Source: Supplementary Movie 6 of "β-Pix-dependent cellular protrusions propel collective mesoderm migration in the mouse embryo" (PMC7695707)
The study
The authors ask what β-Pix (Arhgef7), a guanine nucleotide exchange factor for the GTPases Rac1 and Cdc42, does in mesoderm cells around gastrulation. They compare wild-type mouse embryos with embryos in which the gene is deleted in the epiblast and its descendants (Sox2-Cre), using live-embryo imaging and cultured explants.

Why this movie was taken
It is part of the explant experiments, in which cells can be seen more clearly than in the embryo. Nascent mesoderm was dissected from E7.5 embryos and plated on fibronectin-coated glass. This movie follows a β-Pix mutant mesoderm cell on the free substrate; a companion movie shows a wild-type cell. Imaging is phase contrast, in greyscale, with no fluorescent marker. Single panel, one frame per minute for 0.5 h (30 frames). No clock or scale bar is visible in the frames checked.

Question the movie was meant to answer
Where along its edge does a mesoderm cell lacking β-Pix protrude and retract, and how do its shape and position change over time?

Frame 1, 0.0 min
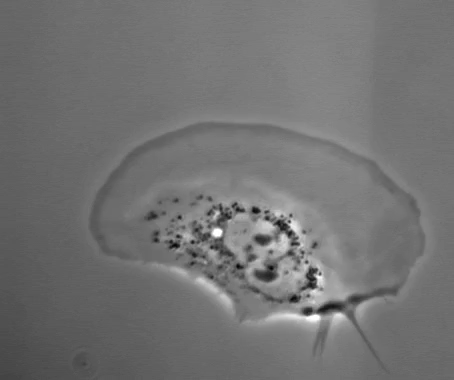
This is a single mesoderm cell, newly emerged from gastrulation and crawling on fibronectin, which its integrins grip. Such cells normally move by polymerising actin in a thin lamellipodium, anchoring it through new adhesions, and pulling the rear in with actomyosin. In other cell types, β-Pix sits at adhesions with GIT and PAK, carries GEF activity for Rac1 and Cdc42, and helps regulate how adhesions mature and disassemble (PMC4106786); the paxillin–GIT1–PIX complex is proposed to localise Rac activity to the leading edge (PMC6930425). This cell lacks β-Pix, so the movie asks whether protrusion can still be confined to one front and coordinated with retraction.

At the start the cell is already polarised into a fan. A broad, organelle-free lamella spans the convex side, which makes up about half of the outline, and its continuous phase-dark rim is probably a dense lamellipodial actin band, smooth along most of the front and slightly scalloped at one flank. The nucleus lies near the opposite edge amid granules that are probably lysosomes, lipid droplets or mitochondria; it looks bilobed or folded, with one dark nucleolus per lobe, though two nuclei pressed together are possible. The rear edge is concave and bright with phase halo, suggesting a thicker margin under tension, and thin straight fibres trail from it, most likely retraction fibres left at old adhesions. So loss of β-Pix has not abolished spreading or front–rear asymmetry here; whether the cell moves or holds its direction cannot be told from one frame.

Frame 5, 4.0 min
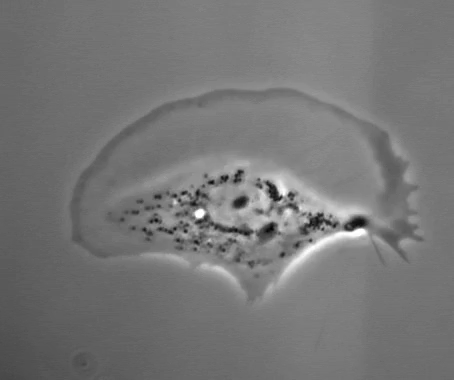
The cell is crawling, so its fan shape is a working front–rear axis: the convex lamellipodium advances at a fairly steady pace, and nucleus and organelles follow. Actin polymerisation and adhesion to fibronectin therefore still drive translocation without β-Pix.

Retraction is uneven. One stretch of rear margin sweeps forward into a taut, bright arc, and its old fibres detach, leaving a faint trace on the substrate. The neighbouring point barely moves for about three minutes, stretching into a pointed tail, then begins to slip. It is probably held by a persistent adhesion while actomyosin pulls the margin on either side.

The flank beside the fast-retracting rear stops protruding. From about 2 min its lamella thickens and darkens, then pulls back between spikes that are probably retraction fibres at remaining adhesions, though ruffling could contribute. The opposite flank keeps extending, so the cell may be turning toward it. Slow adhesion release would fit β-Pix loss, but wild-type cells can also form tails.

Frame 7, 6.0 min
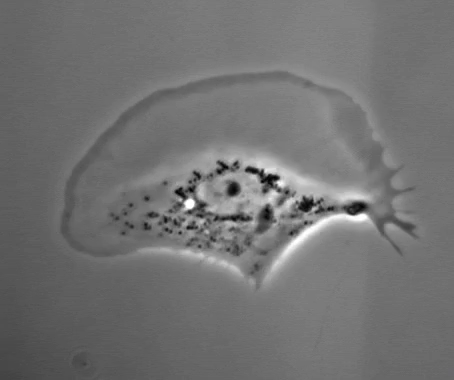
The cell now moves as a unit, obliquely toward its still-protruding flank, supporting the suspected turn. The lamellipodium advances along most of the convex front and rounds out that flank, and the nucleus follows forward and sideways. The pointed tail, previously almost stuck, narrows and slips forward at about the nucleus's pace without snapping free. Its adhesions are probably releasing or sliding gradually under contractile pull, so rear release is delayed here but not blocked.

The opposite flank continues to withdraw. Its membrane pulls back into concave arcs between spikes that lengthen while several tips stay nearly fixed to the substrate. This favours retraction fibres over ruffling as the source of the spikes; one thin fibre beside them disappears. The dark, thickened zone behind this edge broadens inward, perhaps as actin and membrane flow back from the collapsing lamella. Protrusion and retraction therefore remain spatially separated without β-Pix, at least over these minutes, although scattered lateral attachments outlast the retreating edge.

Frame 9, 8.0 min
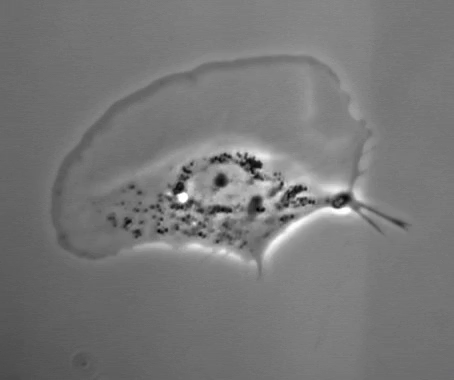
The flank that was withdrawing has now largely collapsed. By 7 min the web of membrane between its spikes is gone, leaving a straight, dark margin that is probably under contractile tension. Most spikes have shrunk or vanished. Two long fibres remain, anchored to the dark knot at the flank's rear corner, and their tips creep inward with the knot, so these last attachments are slipping or peeling. Retraction is also spreading forward: by 8 min new scallops indent the margin nearer the front. The darkened zone behind them fades as its inner boundary moves further in, so the thickening was transient, perhaps as material was redistributed into the lamella.

Meanwhile the lamellipodium keeps advancing along the convex front and opposite flank, and the nucleus follows. The rear tail thins to a thread as its granules withdraw into the body, while its tip slips only slowly. This β-Pix mutant cell therefore clears old margins, but through a few lingering attachments.

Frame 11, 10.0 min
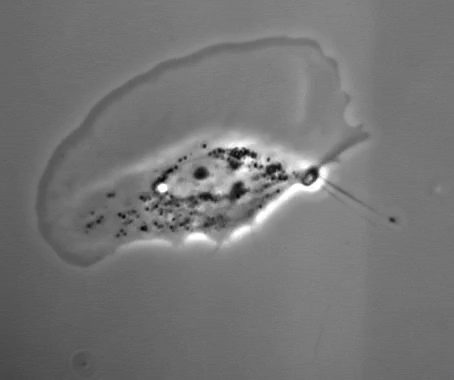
The cell is now releasing its rear in a faster phase, while protrusion at the front stays steady. The rear tail, which had been slipping slowly, is drawn into the margin within a minute, leaving only faint fibres and then shallow, bright arcs between small points. Its last adhesion probably gave way under contractile pull.

The dark knot at the rear corner also speeds up, moving roughly twice as far as the nucleus, so the back of the cell body shortens. Its two fibres no longer keep pace: they stretch and thin, one almost to invisibility. The tip of the other slides in less than half as far as the knot and its thick dark end condenses by 10 min into a round bead joined to the cell by a thin thread, so that attachment is slipping rather than fixed. The lateral corner nearer the front stays essentially fixed, and the margin between it and the knot swings into a thick dark strap, probably a tensed cable of cortex and membrane.

The lamellipodium keeps advancing along the front and the leading flank, whose lobe rounds outward, while scalloping reaches the front corner on the withdrawing side. The turn therefore continues without β-Pix, with release delayed and patchy.

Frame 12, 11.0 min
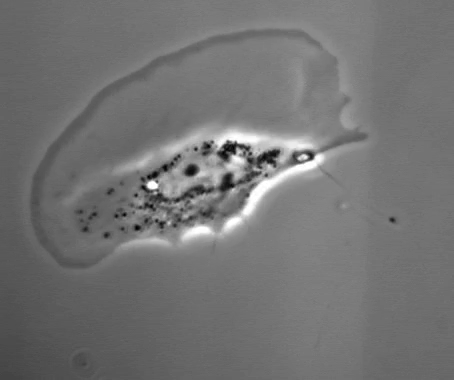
The cell is transferring its rear load onto the remaining lateral anchor. The dark knot again moves about twice as far as the nucleus, but now mainly forward, swinging into line with the nearly fixed lateral corner. It flattens from an oblique ring into an oval along that line, and the strap pivots with it, so the rear margin becomes one bright concave sweep from body to corner. Actomyosin tension along this margin probably straightens it once the old fibres offer little resistance. The thicker fibre has thinned to a faint, slightly bent thread while its bead stays put, so it now probably bears little load.

Elsewhere along the rear, arcs deepen between small points; one point slips forward, leaving a short fibre, while its neighbour hardly moves. The scallop beside the lateral corner also deepens. Meanwhile the lamellipodium advances along the front and leading flank. Protrusion thus continues uninterrupted without β-Pix while adhesions let go one by one, leaving the lateral corner as the most obvious holdout.

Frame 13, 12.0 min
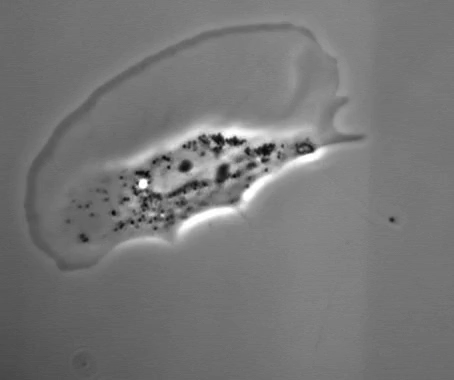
The cell has released another rear attachment, and its rear margin is reorganising around those that remain. The middle point between the arcs lets go, leaving at most a faint trace, and the two arcs merge into one wider, smoother curve. The neighbouring point nearest the leading lobe holds almost still, while the other, toward the knot, slips forward and pulls out a short fibre. Contractile load has probably shifted to these survivors, since a longer free margin pulls harder on its ends.

The thread to the bead can no longer be followed from the body, although faint stubs remain beside the bead, which hardly moves. Whatever still links them probably bears little load. The dark knot moves forward at about the nucleus's pace, its catch-up slowing, and granules now lie close to it as it merges with the body.

The lateral corner still barely moves, but the scallop beside it deepens into a round notch between two fixed spikes, and the thickened lamella behind it extends inward. The lamellipodium keeps advancing along the front and leading flank, so the β-Pix mutant cell progresses without waiting for complete lateral release.

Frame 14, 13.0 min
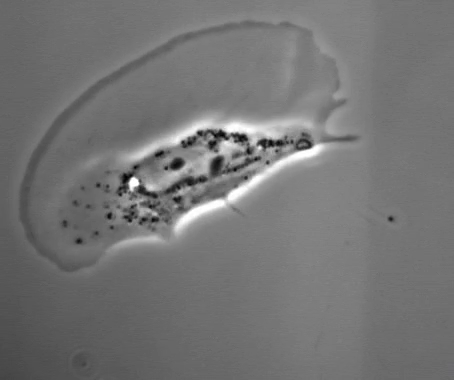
The β-Pix mutant cell is converting its rear attachments into thin tethers. The rear point toward the knot, which had already begun to slip a minute ago, slides forward farther than the nucleus and lengthens its fibre, whose far end moves only slightly, so the arc toward the knot flattens. Membrane is probably being pulled off a persistent adhesion. The point nearest the leading lobe still slips only a little, so these two attachments are yielding at different rates.

The lateral corner also starts to yield. Its tip creeps inward and its broad base collapses to a narrow spike as the notch beside it deepens; the spike above thins with its tip nearly fixed. The dark knot, however, almost stalls while the nucleus moves on and pivots slightly, so the body stretches between them and granules line up toward the knot, consistent with tension along that axis.

Advance continues along the front and leading flank, but near the withdrawing front corner the dark rim thins, the margin becomes serrated and its advance stops, so protrusion is failing there first.

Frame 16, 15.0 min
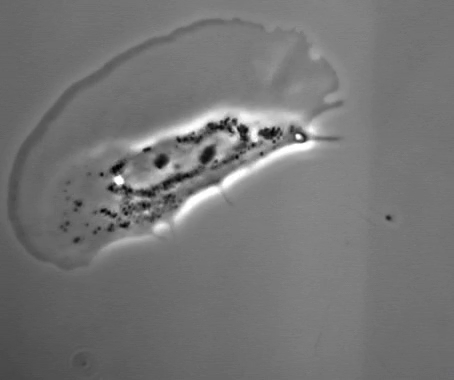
The β-Pix mutant cell is losing protrusion at the withdrawing front corner, so its active front is narrowing toward the leading side. By 15 min the dark rim there is gone; the margin has become toothed and fallen back, with a small notch, while the darkened zone behind it spreads inward. This supports the suspected weakening, probably through less actin assembly and continued inward flow. The rest of the convex front advances, but the lowest part of the leading lobe has nearly stopped.

The lateral corner, long the main holdout, now slips inward steadily at about the nucleus's pace, whereas the spike above moves its tip only slightly. The adhesion beneath the corner is probably sliding under load.

Along the rear, the tether drawn out earlier now shifts its far end forward too. The neighbouring point splits into two, each trailing a fibre, with a small bright bulge of margin between them. The dark knot has rounded into a dark-rimmed, bright-cored body, probably a vacuole or other inclusion lodged at the rear corner. It lags the nucleus, whose nucleoli move apart slightly, consistent with continued stretching of the body, though rotation could contribute.

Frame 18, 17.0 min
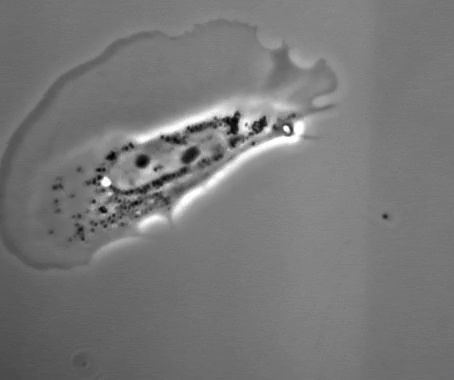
The β-Pix mutant cell is losing front from its withdrawing side, and its turn is sharpening: the nucleus now travels almost straight toward the leading flank. The front corner collapses into two deep, rounded notches, with a darkened strut of lamella between them. This is probably contraction pulling membrane back between surviving adhesions. By 17 min a stretch of the middle front has also dented back with a toothed margin, so protrusion falters beyond the corner, while the front on the leading side keeps advancing.

The rear unloads further. The tether to the far rear point is gone by 16 min, leaving only a brief trace, and its two arcs fuse into one smooth sweep. Of the paired points, one holds still while the other slides toward the leading flank, widening the bulge between them into an arc. The bead at the old fibre tip slides slowly toward the cell, at about a fifth of the nucleus's pace, so a thread too thin to see probably still connects it.

The lateral corner shrinks to a faint thread as the margin behind the knot rounds up and brightens, probably a thickened or blebbing edge relieved of tension. The spike above, long fixed, now slips slightly. The knot still lags the nucleus.

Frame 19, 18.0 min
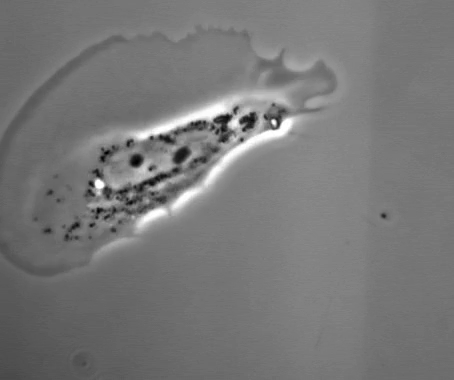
The β-Pix mutant cell is now pulling its trailing end in faster than its nucleus advances, reversing the lag of the previous minutes. The dark knot moves about twice as far as the nucleus while its fibre fades to a faint trace, and the two nucleoli draw slightly closer, consistent with the body shortening as tension along it relaxes. The weakened anchor has probably released, letting stored contractile load shorten the rear.

The spike above slips only slightly at its tip but is stretched longer at its base, and the lobe beside it stays put. The strut of lamella between the two notches thins to a short spike, so withdrawal continues around stubborn adhesions.

Along the front, teeth now extend farther toward the leading side and the middle falls back. The leading front keeps advancing, and the lower lobe, nearly stopped at 15 min, has moved outward again. At the rear, one point slips forward with its fibre shortened, while the point nearest the leading lobe holds.

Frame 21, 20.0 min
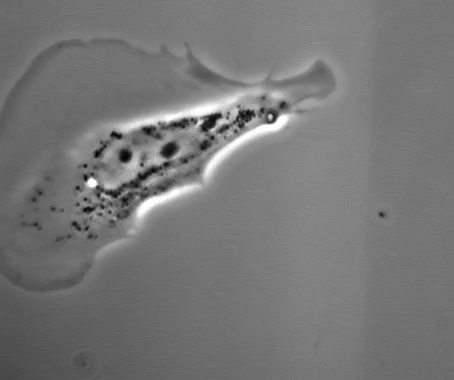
The β-Pix mutant cell has lost its withdrawing front corner in one rapid collapse. Within a minute the toothed margin peels back to a new notch and spike. By 20 min that spike is gone apart from a faint trace, and the notches have fused into one long concave arc. Once the weakened adhesions failed, tension probably passed to their neighbours and the failure spread along the edge; the dark wedge behind the arc is probably gathered lamella.

The lobe beyond the arc stays fixed to the substrate, now on a narrow stalk, so it is becoming a second tail. It probably restrains the knot, which again moves only about half as far as the nucleus: the catch-up seen at 18 min was brief.

At the rear, the slipping point with its short fibre releases and its arcs merge, while a shallow kink nearer the knot holds and sharpens into a cusp. The leading front and lower lobe keep extending, so protrusion is still confined to the side opposite collapse.

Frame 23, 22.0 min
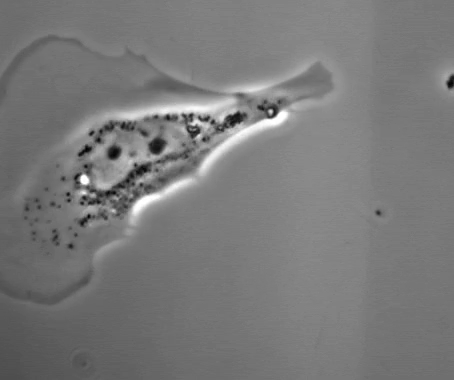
The β-Pix mutant cell is elongating between a moving front and a stuck tail. The nucleus advances toward the leading side while the dark knot gains almost nothing in that direction, and the tail lobe beyond it barely shifts. The body between them therefore stretches and tapers, with granules strung along it. This supports the idea that the lobe restrains the knot, probably through persistent adhesions.

Withdrawal keeps spreading along the old front. At 21 min the dark wedge and a spike still mark the end of the concave arc; by 22 min that attachment has given way and the arc reaches a new toothed corner nearer the leading side. The wedge spreads inward and fades, as earlier thickenings did. The spike at the base of the tail also disappears, leaving a smooth, probably tensed margin.

The lower lobe extends further, and the leading margin is advancing out of view. Along the rear, the cusp slips forward slowly while the point nearest the leading lobe nearly holds.

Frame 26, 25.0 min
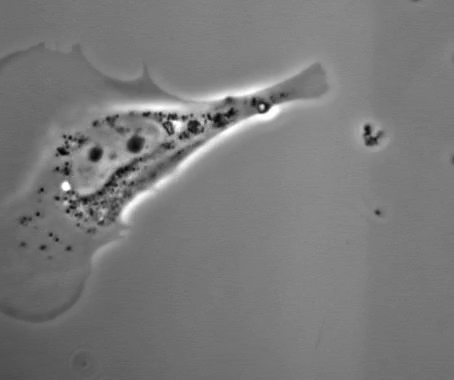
The β-Pix mutant cell keeps elongating against its stuck tail while the last prominent rear cusp lets go. The nucleus moves toward the leading side about twice as far as the dark knot, and the tail lobe beyond barely shifts, with only its end narrowing slightly. As the knot draws away, granules remain in the neck, so the tail lengthens rather than being reeled in. Its persistent adhesions probably still exceed the contractile pull.

Along the rear, the cusp still stands at 24 min and has almost flattened by 25 min, leaving one long, nearly straight, probably tensed margin with slight kinks. The point nearest the leading lobe still holds, trailing a short fibre. The bead, which had been sliding slowly toward the cell, has stopped, so its last thread has probably parted or gone slack.

Withdrawal spreads further along the old front: by 24 min the notch ahead of the toothed corner has deepened, leaving a spike with an almost fixed tip, and at 25 min another small notch appears closer to the leading side. The lower lobe keeps rounding outward, so protrusion persists in the shrinking front still in view.

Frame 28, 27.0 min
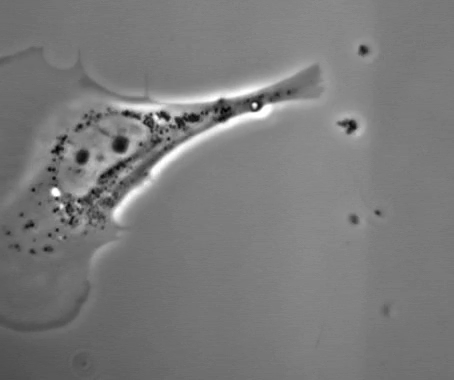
The β-Pix mutant cell keeps stretching between its leading side and stuck tail. The nucleus again moves about twice as far as the dark knot, while the tail end slips somewhat less than the knot and frays between two corners, so its adhesions are probably starting to yield at the centre. The neck thins as granules line up along it, a few lying beyond the knot in the tail itself, but the nucleoli keep their spacing, suggesting that the neck, more than the nucleus, takes up the strain.

Withdrawal advances in two steps along the old front. The notch nearer the leading side deepens into a round scallop by 26–27 min. Then the long-held spike collapses to a thread between 26 and 27 min, merging the arcs on either side into one smooth, probably tensed margin. Beyond the scallop, the visible front has flattened and scarcely advances.

The rear margin bows inward around a small kink by 27 min, probably a minor attachment that still holds. The lower lobe still extends behind a thick dark rim, so protrusion persists there.

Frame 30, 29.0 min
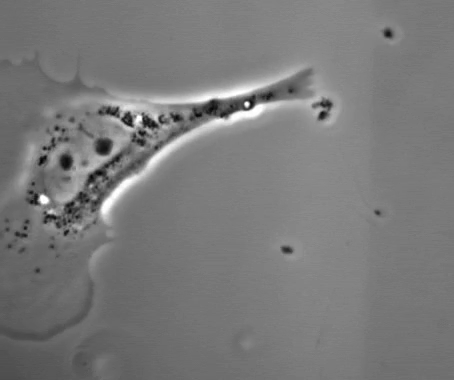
The tail of the β-Pix mutant cell is now sliding rather than holding. Its frayed end slips about as far as the dark knot, so the tail beyond the knot keeps its length, but both move only about half as far as the nucleus and the body goes on stretching. The tail adhesions are probably weakening under load without letting go.

Along the old front, the remnant thread vanishes by 28 min. The scallop deepens, leaving a thinning spike, and by 29 min the visible front beyond has become toothed and slipped back, so collapse now follows the earlier flattening. At the rear, the kink anchors a deeper arc at 28 min, then largely smooths out as it releases, while the point nearest the leading lobe slips inward.

The lower lobe still advances. Over the half hour, this cell protruded directionally without β-Pix, but its protrusive front in view narrowed, and slow, patchy release drew the fan into an elongated shape. Only comparison with wild type can attribute that to β-Pix loss.

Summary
This β-Pix mutant mesoderm cell crawls by extending a broad lamellipodium, probably actin-driven, gripping fibronectin and pulling in its rear, probably by actomyosin contraction. At 0 min it was a fan whose smooth convex front took up about half of its outline, with a concave rear. From 2 to 8 min it advanced obliquely toward one flank while the other thickened, scalloped and collapsed. The rear released piecemeal: a pointed tail came free by about 10 min, and other attachments slipped or stretched into fibres before letting go. From 12–13 min protrusion failed first at the front corner on the withdrawing side, and the failure then travelled along the front toward the leading side: each stretch advanced at a steady pace until its turn came, near the middle at about 15–17 min and at the leading shoulder by about 22 min. The corner collapsed into one concave arc by 20 min. A lobe of the withdrawing flank stayed attached and became a new tail. The body stretched between it and the leading side, and by 29 min the fan had become an elongated cell whose tail was sliding but still attached.

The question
The cell protruded along its convex front and leading flank, about half of its outline at 0 and 10 min and about 40% at 15 min, then over a narrower sector including the lower lobe, whose lowest edge paused from about 13 to 17 min and resumed by 18 min. It retracted at the rear, along the opposite flank, and progressively along the old front. Its shape changed from fan to elongated and tailed. The nucleus kept moving, covering a net distance of about 60% of the cell's starting width, and its path turned by roughly 80°: mostly toward the convex front until 6 min, obliquely until about 13 min, then almost straight toward the leading side, veering slightly toward the lower lobe at the end. The movie answers clearly where the edge moves until about 18 min, and partly thereafter, because the leading margin leaves view. The authors describe protrusion over about 30% of the periphery in the wild-type companion cell and over 50% here. In the companion movie the cell protrudes from a few lobes at one end, but it too has scalloped margins and rear fibres that stay anchored, so persistent attachments alone do not mark the mutant. One cell of each kind cannot show which features result from β-Pix loss.

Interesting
First, the new tail came from the withdrawing flank and front corner rather than the original rear (15–29 min). Persistent adhesions may turn failed lamella into tail. I am confident of the origin but not the cause; imaging paxillin with traction forces, in mutant and wild-type cells, would test it.

Second, the axis through the two prominent nucleoli swung by about 85°, from roughly front–rear at 0 min to lie along the body's long axis by 15 min, while a nucleus that had looked bilobed or folded became a single smooth oval. The nucleus probably rotated and unfolded as the cell turned and stretched, perhaps through actin or microtubule coupling. Confidence is moderate, since nucleoli can move within the nucleus and two apposed nuclei are not excluded early on; a chromatin label and disruption of the LINC complex would test this.

Third, the dark end of a retraction fibre condensed into a bead by 10 min. After its thread faded from view the bead still slid slowly toward the cell, at about a fifth of the nucleus's pace, until it stopped at about 22 min, while an older fibre trace on the glass stayed fixed. It was therefore probably still tethered by a thread too thin to see, which then parted or went slack. In other cells, swellings of retraction fibres can mature into migrasomes with tetraspanin-4 (PMC9950420). I am fairly confident that the bead came from the fibre and was pulled, but not that it is a migrasome; a membrane label with tetraspanin-4 would test this.

